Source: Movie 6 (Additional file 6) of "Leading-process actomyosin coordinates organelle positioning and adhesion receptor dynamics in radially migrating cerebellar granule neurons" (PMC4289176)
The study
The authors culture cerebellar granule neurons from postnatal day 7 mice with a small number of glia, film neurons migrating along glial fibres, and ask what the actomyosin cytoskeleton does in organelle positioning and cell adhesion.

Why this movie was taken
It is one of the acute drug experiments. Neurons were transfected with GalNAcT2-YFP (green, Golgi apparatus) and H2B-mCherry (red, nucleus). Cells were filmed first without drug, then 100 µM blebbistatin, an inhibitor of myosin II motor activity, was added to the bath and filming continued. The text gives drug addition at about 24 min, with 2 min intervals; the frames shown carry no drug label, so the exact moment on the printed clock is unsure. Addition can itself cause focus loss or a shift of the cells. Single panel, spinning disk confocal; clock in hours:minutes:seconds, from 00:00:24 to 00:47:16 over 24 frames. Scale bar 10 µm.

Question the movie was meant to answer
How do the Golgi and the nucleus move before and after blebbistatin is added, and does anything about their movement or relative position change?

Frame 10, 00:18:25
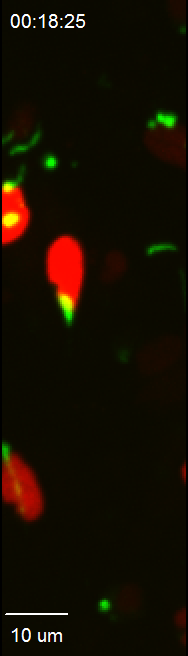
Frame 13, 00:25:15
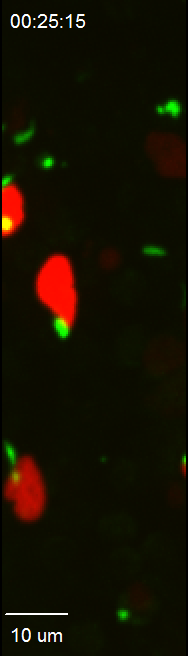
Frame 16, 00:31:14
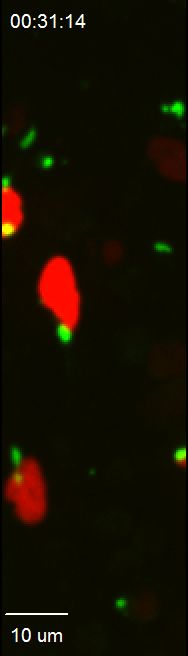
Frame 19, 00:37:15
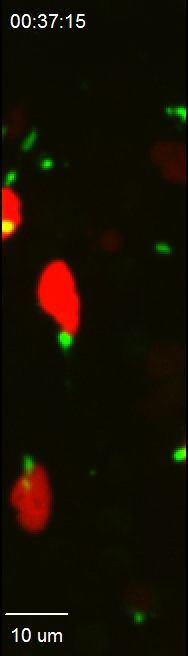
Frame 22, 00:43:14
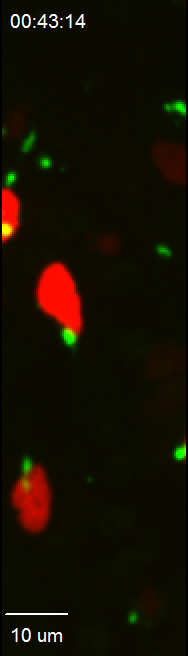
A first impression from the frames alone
Golgi shorten and lose their shape dynamics across several cells after the haze. Seen: before 18:25 these Golgi are tapered or strand-like and change between frames. Afterwards the central one is blunt and compact, the strand beside the upper group shrinks to about half its length, the long strand over the notched nucleus becomes short pieces, and the edge cell's irregular Golgi becomes a steady round spot. The notes mention shortening but not this combined loss of shape fluctuation. Established: actomyosin is implicated in keeping Golgi extended in other cells. Inference: migrating neurons may need myosin II to stretch the Golgi itself, separately from moving it.

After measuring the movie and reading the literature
Some Golgi shorten after blocking myosin II
After a drug that blocks the motor protein myosin II was added, two of three elongated Golgi that could be measured with a correction for fading became shorter, but it is untested whether the drug acts on the Golgi or the Golgi shortens because the cell stops moving.

The tests that would settle cause are missing: no vehicle, washout, light-only control or 3D length is available, and none can be made from these files. What follows is what the flat movie can bear.

The first reader said that Golgi in several cells shorten and lose shape change after the haze. The haze marks drug addition, most likely between frames 10 and 11: the clock skips 2:50 instead of 2:00 and green background rises.

At a fixed threshold the elongated Golgi all look shorter: central 5.7 to 3.4 um, upper-left strand 5.4 to 3.3, right strand 4.0 to 2.4, notched nucleus noisily. But the film fades: a round control spot loses a third of its signal. With a threshold lowered to follow that spot, 2 of 3 shorten: central 5.0 to 3.4 um and right strand 3.2 to 2.4, with no overlap of values before and after. The upper-left strand does not (3.2 to 3.3 um), so that part of the claim fails. Notched and upper-right Golgi were not corrected, and the edge cell is cut. Steadier shape is clear in 2 of 4 elongated Golgi, the two strands, with overlap between frames rising from about 0.56 to 0.82; the central cell rises no more than the round spot at the same threshold, and short objects overlap better anyway.

One further blebbistatin neuron, in Fig. S1, goes by eye from elongated to small oval, though it looks shorter even before drug. With jasplakinolide, Movie 7's central Golgi shortens less, 5.0 to 4.2 um.

That myosin II stretches the Golgi is untested. In undrugged Movie 3 one Golgi goes from 6.0 um while advancing to about 3 um when progress ends, as large a change as here. It is also short in some advancing frames, so no clean rule follows from one cell. The central Golgi here was shortening before drug, from 6.7 to 5.5 um. Tilt into z remains possible, though the nucleus keeps its aspect ratio.

The paper plots velocity, not shape; its Fig. 2A and S1 picture the change, and the passages I searched do not mention it. Nearest known is the compact Golgi after loss of MYO18A or F-actin, read as lost tension; in young neurons cytochalasin left compactness unchanged. Nine searches gave no report of minutes-scale Golgi shortening after myosin II block in migrating neurons, which is weak evidence of absence.

Verdict: real in two Golgi, overstated for the rest, cause open. Next: 3D Golgi length against speed with vehicle and washout, including cells that pause unaided.

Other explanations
The remaining 40% is shared by four rivals, which may combine.
1. Fading against a fixed threshold, 12% as the main cause. For: signal falls by a third; it fully accounts for the upper-left strand. Against: central and right strand survive the correction, control spot stays 2.1 um.
2. Tilt, focus or projection change at addition, 8%. For: a shift at frame 11, where central drops 4.9 to 4.1 um in one frame; its width rises only 2.26 to 2.46 um; only a flat view exists. Against: shortening continues for several frames; nuclear aspect ratio stays near 1.9-2.1; 10 um z-stacks were taken, projection inferred.
3. Natural migration cycle, 12%. For: Movie 3 shows the same range without drug; Movie 7 central falls 6.5 to 4.6 um before its drug. Against: two separate Golgi shorten over the same frames.
4. Blebbistatin phototoxicity or light exposure, 8%. For: blue-range excitation with 100 uM drug, no light-only control. Against: authors report that velocity effects persisted with 560 nm imaging, data not shown; shape not reported.

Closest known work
Nearest: PMC4595774 (opened), GOLPH3-MYO18A-F-actin review: loss of MYO18A or F-actin condenses the extended Golgi to a compact ball, read as lost tensile force. Same: actin- and myosin-linked compaction. Differs: MYO18A not myosin II, not migrating neurons. Left as new: minutes-scale shortening after blebbistatin in this culture, 2 of 3 Golgi, cause untested.
PMC5665954 (opened): notes that actin depolymerization compacts the Golgi; blebbistatin produces RAB6 membrane tubes. Same: myosin II acts at the Golgi. Differs: tubes, not whole-organelle shortening.
PMC3973554 (opened): hippocampal neurons; ROCK or RhoA inhibition partly restores compact Golgi after TTC3 overexpression; cytochalasin D has no effect on compactness at 1 day and fragments it at 7 days. The last point goes against a general actin-tension rule in neurons. Differs: fixed cells, compact-or-fragmented score.
PMC4289176 (source, opened): Golgi velocity only.

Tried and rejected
Fixed-threshold length as sole evidence (control spot fades by a third). Half-own-peak length for the central Golgi (peak saturated near 245 throughout). Edge cell and right-hand cluster (cut by the frame, or lost by the tracker). Movies 8-10 as length controls (single 5-min clips). Movie 7 central track at threshold 50 (lost; threshold 90 used). My earlier wording that Golgi length follows movement (Movie 3 frames 1-4 and 19-32 do not fit it cleanly), and that several cells shorten in synchrony (only two Golgi survive correction).

